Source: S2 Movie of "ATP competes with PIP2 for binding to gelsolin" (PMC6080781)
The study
The authors use purified human gelsolin, an actin filament severing and capping protein, to ask how ATP, PIP2 (a membrane phospholipid) and calcium affect one another's binding to it. There are no cells in this movie.

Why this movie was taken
It is a confocal time course of artificial phospholipid vesicles (1% PIP2, 79% PC, 20% PS) with Alexa488-labelled gelsolin (15 µM), in a flow cell where the solution can be exchanged and tissue fibres keep vesicles in view. ATP (0.5 mM) is added during the experiment; the moment of addition is not stated. Red: gelsolin-Alexa488. Blue: rhodamine590 filling the vesicles. Layout, judged from the frames: top left gelsolin, bottom left vesicles, bottom right merge; top right is black. Optical slice about 3 µm. Playback is six times real time; frame interval not given. No clock or scale bar is visible in the first and last frames.

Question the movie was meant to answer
What happens, if anything, to the gelsolin signal and to the vesicles when ATP is added?

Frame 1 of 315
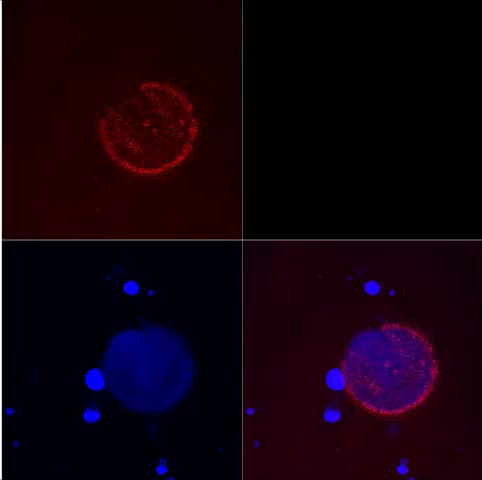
Gelsolin is coating the membrane of one large vesicle. Its label forms a bright, grainy rim around most of the rhodamine-filled lumen, well above the weak haze of what is probably free protein in the surrounding solution. The vesicle stands in for the inner face of a plasma membrane: neutral PC carries acidic PS and a little PIP2. From other work, basic stretches of gelsolin bind the PIP2 headgroup, which inhibits severing and releases gelsolin from actin filament ends. ATP also binds gelsolin, at sites thought to overlap those for PIP2, so adding it tests whether a soluble polyphosphate can compete with the membrane lipid for the protein.

The coat is uneven. Gelsolin is clustered in puncta across the vesicle face and nearly absent from a sector at the upper left, where the rhodamine outline has a shallow notch. That sector may be a second vesicle or lobe pressed against the first, or a membrane patch poor in PIP2; one slice cannot decide. The smaller, rhodamine-rich bodies nearby show no clear gelsolin rim, so binding differs between structures, perhaps because their lipid content differs. The rhodamine-filled lumen is a separate readout of whether the vesicle stays intact. Nothing in this frame shows whether ATP has arrived, so I treat it as the starting state.

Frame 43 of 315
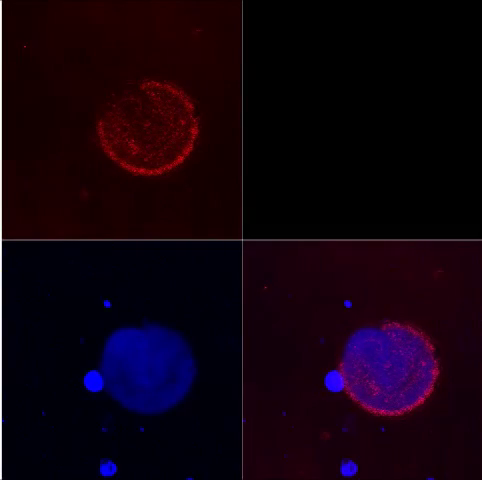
Gelsolin is still bound to the large vesicle, with no sign of net release. Its rim has kept its brightness and its arc, and the poorly labelled sector is still there. A steady coat is compatible with continuous exchange between bound and free protein. The puncta across the vesicle face flicker in brightness, but the brightest ones, including the one near the middle and the group at its lower side, keep the same places. The gelsolin clusters therefore do not visibly wander over the membrane here; they are probably large or cross-linked assemblies, or are held by something outside the vesicle, because small clusters in a fluid bilayer should diffuse.

The lumen keeps its rhodamine and the outline, notch included, is intact, so the membrane has not ruptured. The lumen even brightens by about a sixth and its profile widens by about 3%, while the gelsolin rim stays level; a slow change of slice level or a little flattening of the vesicle would do this. Around it, one small rhodamine-rich body sweeps past and leaves, another drifts away more slowly, and new specks arrive, while the large vesicle and the body beside it hold their places. The solution is therefore probably moving past held vesicles, but that motion cannot show that ATP has arrived. If it has, it has not yet visibly displaced gelsolin.

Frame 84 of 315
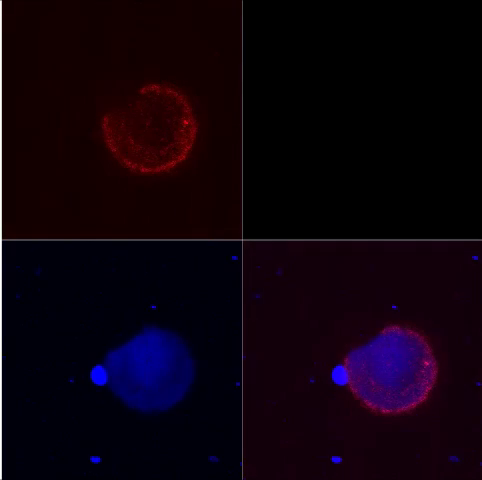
The vesicle's gelsolin-poor lobe has collapsed or slid out of the slice, while most of the gelsolin coat stays on the rest of the membrane. The bulge holds until about frame 57, flattens by frame 63, and is a straight edge by frame 70, leaving the gelsolin rim as an open arc. Because it disappears without the main body bursting, the sector was more likely a distinct lobe or adjoining vesicle than a PIP2-poor patch on one sphere. The main body keeps its rhodamine, but its profile narrows by about a tenth.

Over the same stretch, passing specks become streaked, the rim briefly blurs, and the attached rhodamine-rich body shifts slightly inward. Stronger flow is probably tugging on the vesicle, so mechanical stress could explain the lobe's loss without ATP. The haze of free gelsolin swings up and down from scan to scan, so it gives no reliable sign of solution exchange. The rim dims by about a fifth and the face puncta fade: early unbinding is possible, by ATP competition or simply by dilution of free protein. However, the edge of the rhodamine lumen becomes much softer at the same time, so a change of slice level or tilt is at least as likely.

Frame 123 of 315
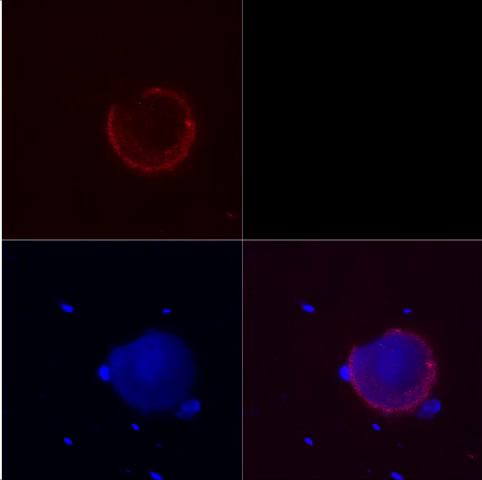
Gelsolin is still held on the vesicle membrane, and the dimming in this interval mostly reverses. By about frame 110 the rim is faint and broken into grains. By frame 123 it is again a sharp, continuous arc, about a fifth weaker than at frame 84 on the side away from the attached body but stronger beside it, while fewer puncta lie across the vesicle face. The rhodamine lumen fades and recovers on the same schedule, and the attached body looks smaller at the end. ATP competition should not dim the enclosed dye or brighten one side of the coat, so a shift or tilt of the vesicle relative to the optical slice is the likelier cause. That also weakens my earlier hint of early unbinding, although the part of the coat that did not recover leaves some room for it.

The vesicle stays closed and keeps its dye, although its profile is slightly smaller, from the new slice or some real shrinkage. A rhodamine-bearing body without a clear gelsolin rim arrives beside it by frame 117 and stays, while specks still stream past. If ATP is present, it has not stripped the coat.

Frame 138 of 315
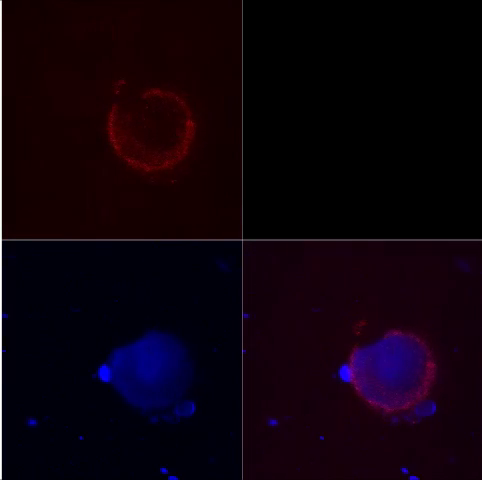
Gelsolin still coats most of the vesicle, but the rim weakens by about 10 to 20% around most of its length and looks grainier by frame 138, and the bright patch on its right flank has faded. The rhodamine lumen also dims by about a tenth and its profile narrows slightly, so part of the loss could again come from the slice level. The rest may be gelsolin leaving, by ATP competition or ordinary exchange, but the change is still within the swings seen earlier.

A ragged gelsolin cluster without rhodamine appears just outside the open end of the rim at frame 138. It could be a shed piece of coated membrane or a protein aggregate. Since other gelsolin specks without rhodamine have drifted past, arrival with the flow is at least as likely, and no detachment was seen.

Below the vesicle, small rhodamine-bearing bodies collect beside the recent arrival by frame 131 and stay, with a few faint gelsolin puncta among them. They are probably vesicles caught from the flow, because the main vesicle keeps its outline and dye and shows no budding.

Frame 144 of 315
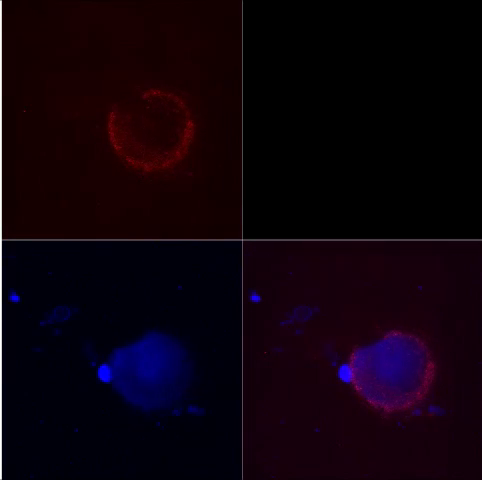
Gelsolin remains on the vesicle, but the coat is a little thinner and grainier along the upper arc, and the unlabelled gap at its open end may be slightly wider. The lumen keeps its rhodamine level and outline, so the membrane is intact and a focus shift is not an obvious cause. This fits a slow net loss of bound protein, perhaps as ATP competes with PIP2, but the change is still too small to separate from earlier fluctuations or bleaching.

The ragged gelsolin cluster is gone by frame 140, which favours passing material, although a shed fragment carried away is not excluded. A column of rhodamine-rich bodies appears beside the small attached vesicle and is gone by frame 144; it may be one moving vesicle scanned repeatedly. The attached vesicle itself stays put. The bodies below the main vesicle, which I described as staying, have mostly dispersed or moved on, so they were only loosely held while flow continued.

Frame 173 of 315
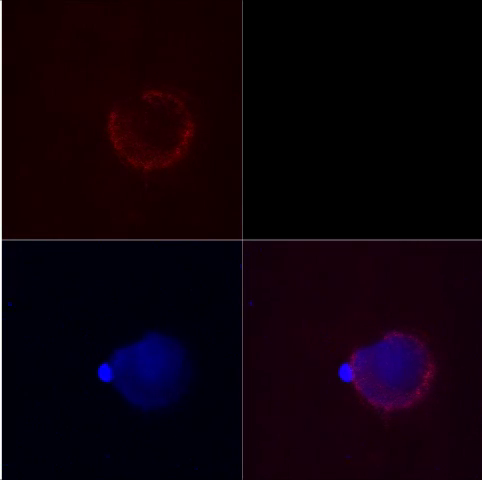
Gelsolin is still being held by the membrane, but the coat continues to thin slowly. The rim is patchier by frame 173, most clearly along the lower arc, where a nearly continuous band has become separate grains about a fifth dimmer, and on the upper right shoulder. The open gap has not clearly widened further. The lumen keeps its rhodamine and outline and the attached vesicle stays in place, so neither rupture nor a large focus shift accounts for the loss. Slow net unbinding, with ATP competing for the PIP2-binding sites, is one reading; bleaching of Alexa488 or loss of free protein from the solution could look the same.

A short, faint gelsolin strand hangs from the bottom of the vesicle from about frame 154 and is still there at frame 173. It may be coated membrane drawn into a tether by the flow, or a thread of aggregated protein; no release is seen.

Most loose rhodamine-bearing bodies have cleared, apart from brief passers-by such as a large one at frame 168. Flow has probably washed them out, while the main vesicle remains held.

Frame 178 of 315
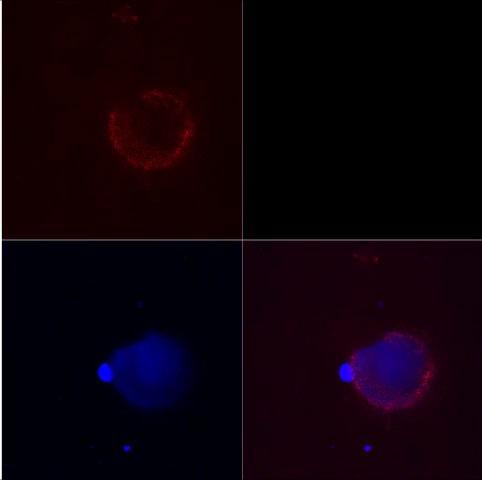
The membrane keeps its gelsolin over this short interval. The rim has the same open arc, the same gap and nearly the same grain brightness, with at most a slight fading along the lower right that is no larger than earlier flicker. If ATP is competing for the PIP2-binding sites, the net loss is too slow to register over so few frames. The lumen keeps its rhodamine and the attached vesicle stays in place, so the membrane is still sealed.

The faint gelsolin strand below the vesicle stays attached with nearly unchanged signal, as a tether would. A ragged gelsolin cluster lacking rhodamine appears well away from the vesicle by frame 178. Like the one at frame 138, it is probably an aggregate or empty coated membrane carried by flow, since nothing links it to the rim. Conversely, a large rhodamine-rich clump present at frames 174 and 175 carries no clear gelsolin and is gone by 178, again showing that gelsolin does not coat every dye-bearing body.

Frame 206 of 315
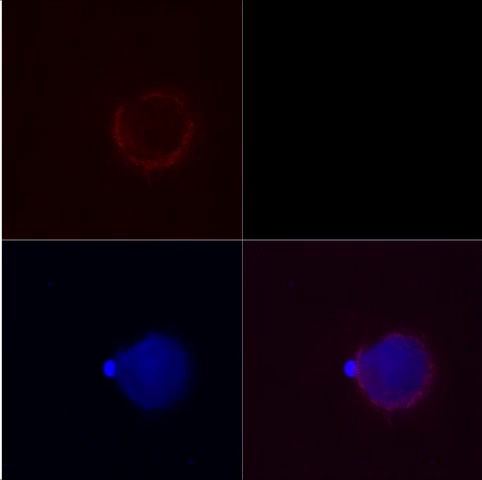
Gelsolin signal is now falling more clearly on part of the vesicle surface, probably because protein is leaving. The rim dims most on its right flank, by about a third, chiefly between frames 189 and 201; the lower arc and the side facing the attached vesicle lose much less, and the puncta across the lower face fade. The rhodamine lumen meanwhile brightens by nearly a tenth and its edge sharpens, so leakage or a loss of focus does not explain the drop. ATP competing for gelsolin's PIP2-binding sites fits, but ATP in solution should reach all of the exposed membrane, so the uneven loss suggests that a tilt relative to the slice also contributes. The surrounding haze dims a little too, so washout of free protein or Alexa488 bleaching remains possible.

The membrane stays sealed, although its side next to the attached vesicle draws slightly inward and that vesicle's profile shrinks. Both could reflect slight shrinkage or the same tilt. The faint gelsolin strand below the vesicle persists throughout, so it is probably tethered membrane or protein drawn out by flow.

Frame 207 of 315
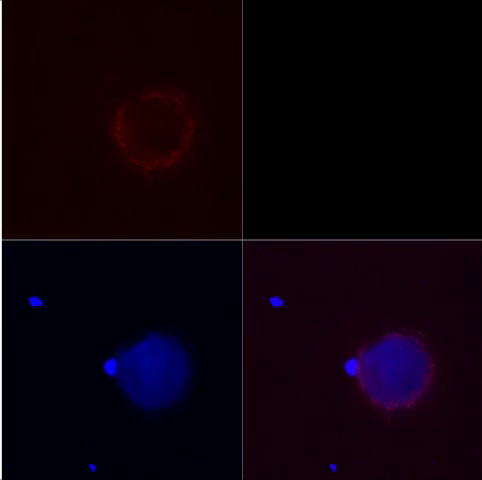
The gelsolin coat weakens in this single step. The rim keeps its open arc and gap, and the short strand below persists, but the grains soften and the signal falls by about a tenth overall and by nearly a fifth on the right flank. That is more than the coat changed between most recent scans and continues the decline seen since about frame 189, as fits ATP displacing gelsolin from PIP2. One step cannot separate unbinding from a small change of slice level. The lumen keeps its rhodamine and outline, so the membrane remains sealed, and the attached vesicle stays put apart from a very slight shift.

Two compact rhodamine-bearing bodies appear well away from the vesicle. They were probably carried in by flow rather than released, since the main vesicle shows no budding or loss of dye. Neither carries a visible gelsolin rim, like most earlier passers-by, though such a small, briefly scanned body could hide a weak coat.

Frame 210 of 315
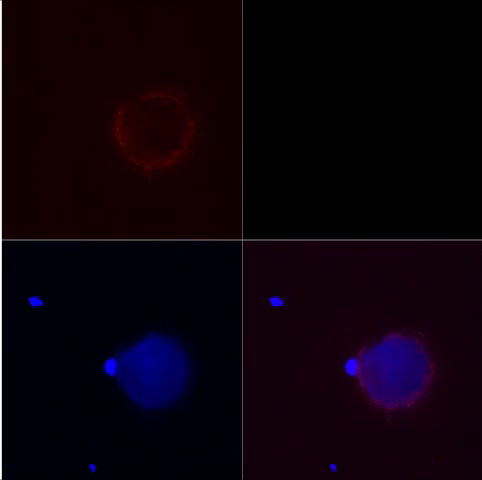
The gelsolin coat and the sealed vesicle do not change over these three frames. The open arc, its gap, the short strand below and the rhodamine-filled lumen all persist at the same brightness.

The two compact rhodamine-bearing bodies seen at frame 207 also stay exactly in place with unchanged outlines, although most earlier loose bodies passed quickly. Small free vesicles would normally jiggle by Brownian motion, so such complete stillness most likely means that these movie frames repeat a single scan. The steady coat then says nothing about how fast gelsolin is unbinding, and the interval neither supports nor weakens ATP competition for gelsolin's PIP2-binding sites.

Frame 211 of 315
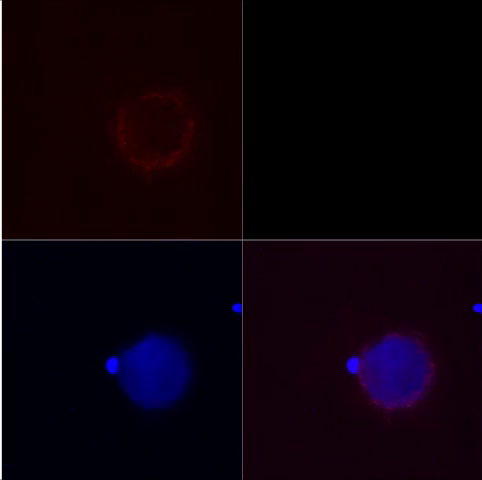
Gelsolin stays on the sealed vesicle, but the part of its coat facing the attached vesicle loses about a fifth of its signal in this step, while the lower arc does not change. The open arc and gap remain. The attached vesicle and the adjoining membrane shift slightly together toward the main lumen, which looks marginally rounder and keeps its rhodamine. The dimming is confined to the side that moved, so a small tilt or tug from flow explains it at least as well as ATP releasing gelsolin from PIP2, which should act on all the exposed membrane.

Both compact rhodamine-bearing bodies vanish at once, and another appears at the far side of the field, without a visible gelsolin rim. Their simultaneous replacement, after complete stillness, favours frames 207 to 210 repeating one scan over the bodies having lodged. That stillness therefore says nothing about whether flow paused or gelsolin stopped leaving; only changes between scans bear on ATP competition for the PIP2-binding sites.

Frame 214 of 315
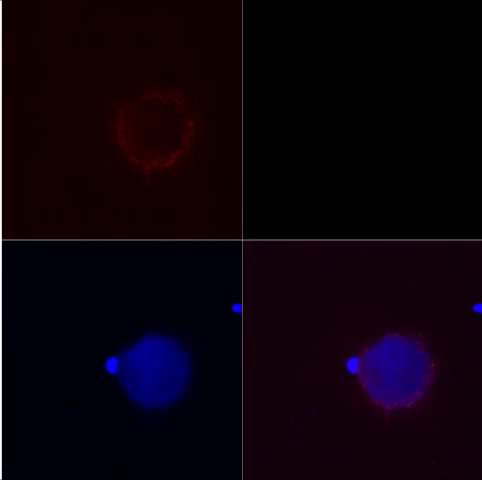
The gelsolin coat and the sealed vesicle do not visibly change over these frames. The open arc of bound protein, its gap, the short strand below and the rhodamine-filled lumen all persist, and the slight softening of a few gelsolin grains is within flicker. The attached vesicle also holds its place.

The rhodamine-bearing body that appeared at the far side of the field at frame 211 stays exactly still through frame 214, just as the earlier pair did from 207 to 210. A free vesicle in flow should drift or jiggle, so this second still run strengthens the view that one scan is shown over several movie frames, though a body lodged on the chamber surface or a fibre could look the same until it moves. The steady coat therefore probably covers little or no new sampled time, and it neither supports nor weakens ATP competition for gelsolin's PIP2-binding sites.

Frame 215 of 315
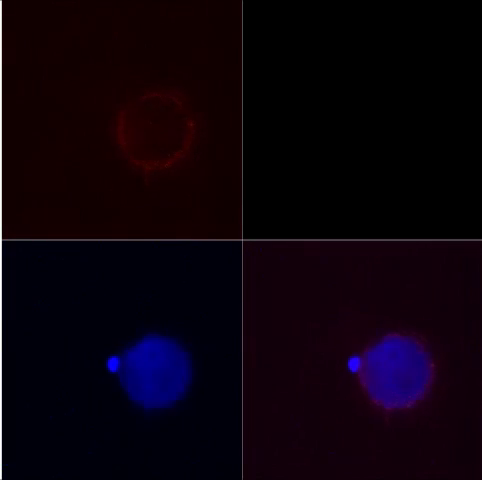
The membrane still holds a thin gelsolin coat, which dims slightly in this step. The lower arc and lower right lose about a tenth of their signal, while the side facing the attached vesicle hardly changes; the rhodamine lumen is marginally brighter. The vesicle therefore stays sealed, and simple loss of focus is not the obvious cause. Together with the previous two scans, when the right flank and then the facing side dimmed, the loss has now touched most of the coat. That would fit ATP competing for gelsolin's PIP2-binding sites, but bleaching or washout of free protein would look similar.

The attached vesicle again moves slightly toward the main one, probably from a small tug or tilt. The rhodamine-bearing body at the far side vanishes after its still run, so it was passing rather than lodged. Updates at 207, 211 and 215 suggest a new scan about every four frames here.

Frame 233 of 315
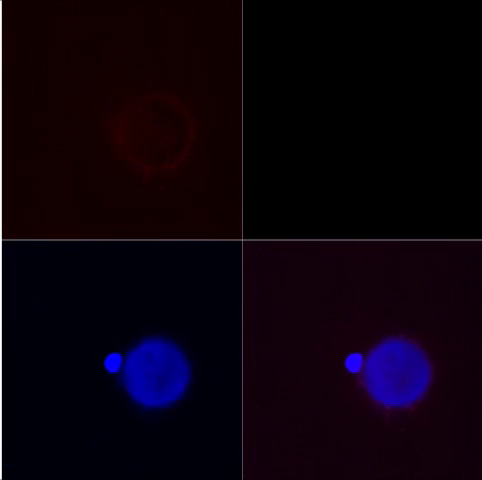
The vesicle's gelsolin coat weakens sharply here, losing over 40% of its remaining signal, and ATP competing for the PIP2-binding sites is a plausible cause, though not the only one. Between about frames 218 and 224 the rim loses most of its bright grains all the way around; by frame 233 it is a faint, smoother ring with a diffuse haze toward the attached vesicle. Some protein therefore remains, and the strand below persists.

The membrane has not ruptured: the lumen retains its rhodamine and brightens by about a fifth. Its profile becomes slightly smaller and rounder, pulling in beside the attached vesicle, whose own profile enlarges. That pairing suggests the slice now cuts the two bodies at different levels. However, the lumen's edge becomes sharper rather than softer, so simple blurring does not explain the loss of the rim. A changed level could still lower it by cutting the membrane less obliquely, so unbinding may explain only part of the drop; bleaching would be expected to be more gradual.

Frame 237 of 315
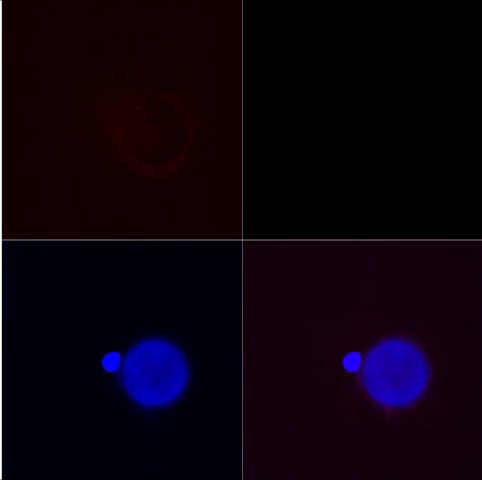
The gelsolin coat weakens a little more. The faint ring of frame 233 holds through frame 236, then by frame 237 breaks into dim grains along the lower and right membrane, with only diffuse label left toward the attached vesicle. The strand below also becomes hard to distinguish. One step is small against earlier flicker, but it continues the loss seen since about frame 218 and shows no recovery, as fits ATP competing for gelsolin's PIP2-binding sites.

The membrane still encloses its rhodamine, with nearly the same brightness and round profile, so gelsolin signal is being lost without rupture. The main and attached vesicles shift slightly together, as flow or drift would cause, but neither changes size much. A further large change of slice level is therefore less likely here than in the previous interval, although a thin, dim coat would still be sensitive to a small focus change. Bleaching and washout of free protein also remain possible.

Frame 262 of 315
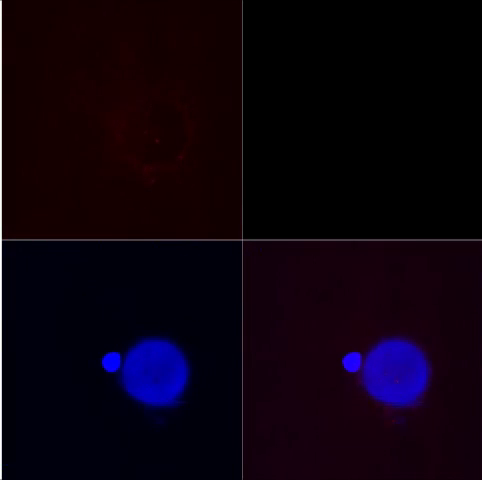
Gelsolin loss slows markedly, leaving a faint residual coat on the membrane. The grainy ring dims only a little more between frames 237 and 262, by roughly a seventh, and stays traceable along the lower membrane and the side away from the attached vesicle. Its other side is hidden in diffuse label that covers the attached vesicle and spreads slightly beyond it. That haze could be released protein or out-of-focus label. Both vesicles keep nearly the same profile, and the main lumen is a little brighter, so a large slice shift is unlikely. Slowing would fit ATP competition approaching a new balance, or a remaining pool that ATP does not reach; steady bleaching or washout would have to have slowed as well.

Loss is not uniform: one compact gelsolin punctum appears on the vesicle face by frame 254 and remains, probably an aggregate or a tightly held cluster. Label is again visible below the vesicle, so the strand I found hard to distinguish was probably not lost.

At frame 262 the lower membrane looks slightly flattened, with a thin rhodamine spur and a faint dye-bearing wisp beneath. A tug during scanning or passing material could explain this; the filled lumen argues against rupture.

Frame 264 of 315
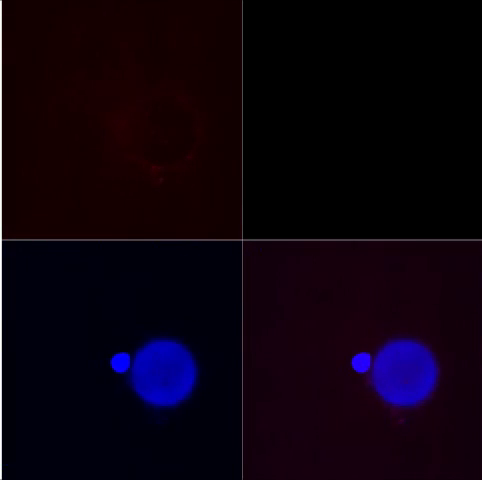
Both vesicles are carried sideways together by frame 264, probably by a tug from flow or the supporting fibres, and the membrane stays sealed. The main vesicle regains a round profile and keeps its rhodamine. The flattening and spur disappear, and the dye-bearing wisp below was already near its new position at frame 262. The vesicle therefore probably jumped while that scan was being recorded, so those features were not membrane deformation or leakage.

The remaining gelsolin grains on the lower right membrane and the label below move with the vesicle, which supports attachment to it, including the suspected tether. The compact punctum on the vesicle face is lost or nearly so, so it was not as persistently held as I suggested; it may have detached or left the slice. The faint gelsolin rim is otherwise little changed, so this jump adds no clear evidence for further unbinding or ATP competition with PIP2.

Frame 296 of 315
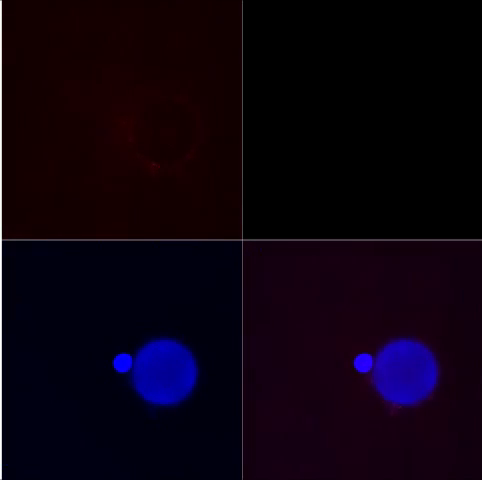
Gelsolin loss has nearly levelled off, leaving a small residual pool on or near the membrane. The broken, faint ring persists from frame 264 to 296 with changes no larger than flicker, and diffuse label remains beside the attached vesicle. A plateau would fit a new balance in which ATP occupies much of the gelsolin while some stays bound to PIP2 or in aggregates. Continued bleaching or washout should keep dimming the coat, but the signal is so close to background that slow further loss could be missed.

The membrane stays sealed: the main lumen keeps its rhodamine and round profile. The attached vesicle rounds up slightly and edges closer, probably relaxing after the earlier jump. The gelsolin grains hanging below, with their faint dye-bearing wisp, draw up against the lower membrane by about frame 280. A tether recoiling as drag eases would do this, and no loose vesicles are seen passing, though rotation out of the slice could also shorten it.

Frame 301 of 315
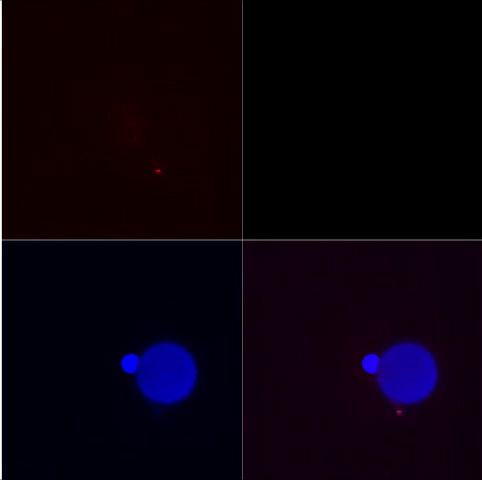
The main vesicle's membrane now shows almost no gelsolin, and the change is abrupt: the faint broken ring is still traceable through frame 300 and sinks into background at frame 301, in one scan. In the same step the main profile narrows by about 7% and shifts slightly, the attached vesicle moves in until it touches, and a compact gelsolin punctum just below the vesicle becomes more than twice as bright. A small rotation or slice change would alter all of these at once, so this last step is weak evidence for a burst of release by ATP. The lumen keeps its rhodamine and a sharp edge, so rupture is excluded and simple blur is unlikely, and some further release remains possible. The ring was so close to background that a small change could hide it.

The punctum lies beside the faint dye-bearing wisp. It is probably an aggregate or coated membrane remnant on the tether, now better centred in the slice. Diffuse signal also remains over the attached vesicle, so it may be out-of-focus label there or rhodamine bleed-through rather than released protein.

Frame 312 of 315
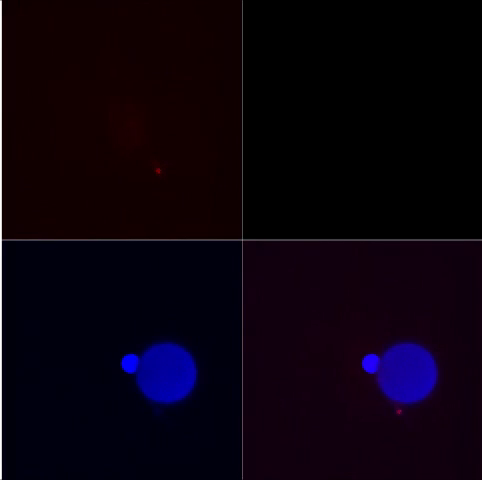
The system does not visibly change over these frames: the main vesicle has no clear gelsolin coat, its lumen keeps the same size and rhodamine, and it still touches the attached vesicle. The two vesicles are completely still, so these frames may repeat one scan or a few nearly identical ones. The absence of rebinding therefore says little about whether gelsolin would return, and it cannot by itself rule out a passing change of slice level at frame 301. Bleached or washed-out label would also fail to return, and the signal is too near background to exclude a trace of bound protein.

The membrane remains sealed, so losing most of the coat has not visibly destabilised it. The gelsolin punctum below stays put beside its dye-bearing wisp, probably as a tethered aggregate; its peak fades smoothly from frame to frame, even between scans, which is better explained by image compression than by loss of protein. Diffuse label persists around the attached vesicle, wider than its lumen. Since the dye-filled main lumen shows no matching signal, rhodamine bleed-through now seems less likely than out-of-focus gelsolin there.

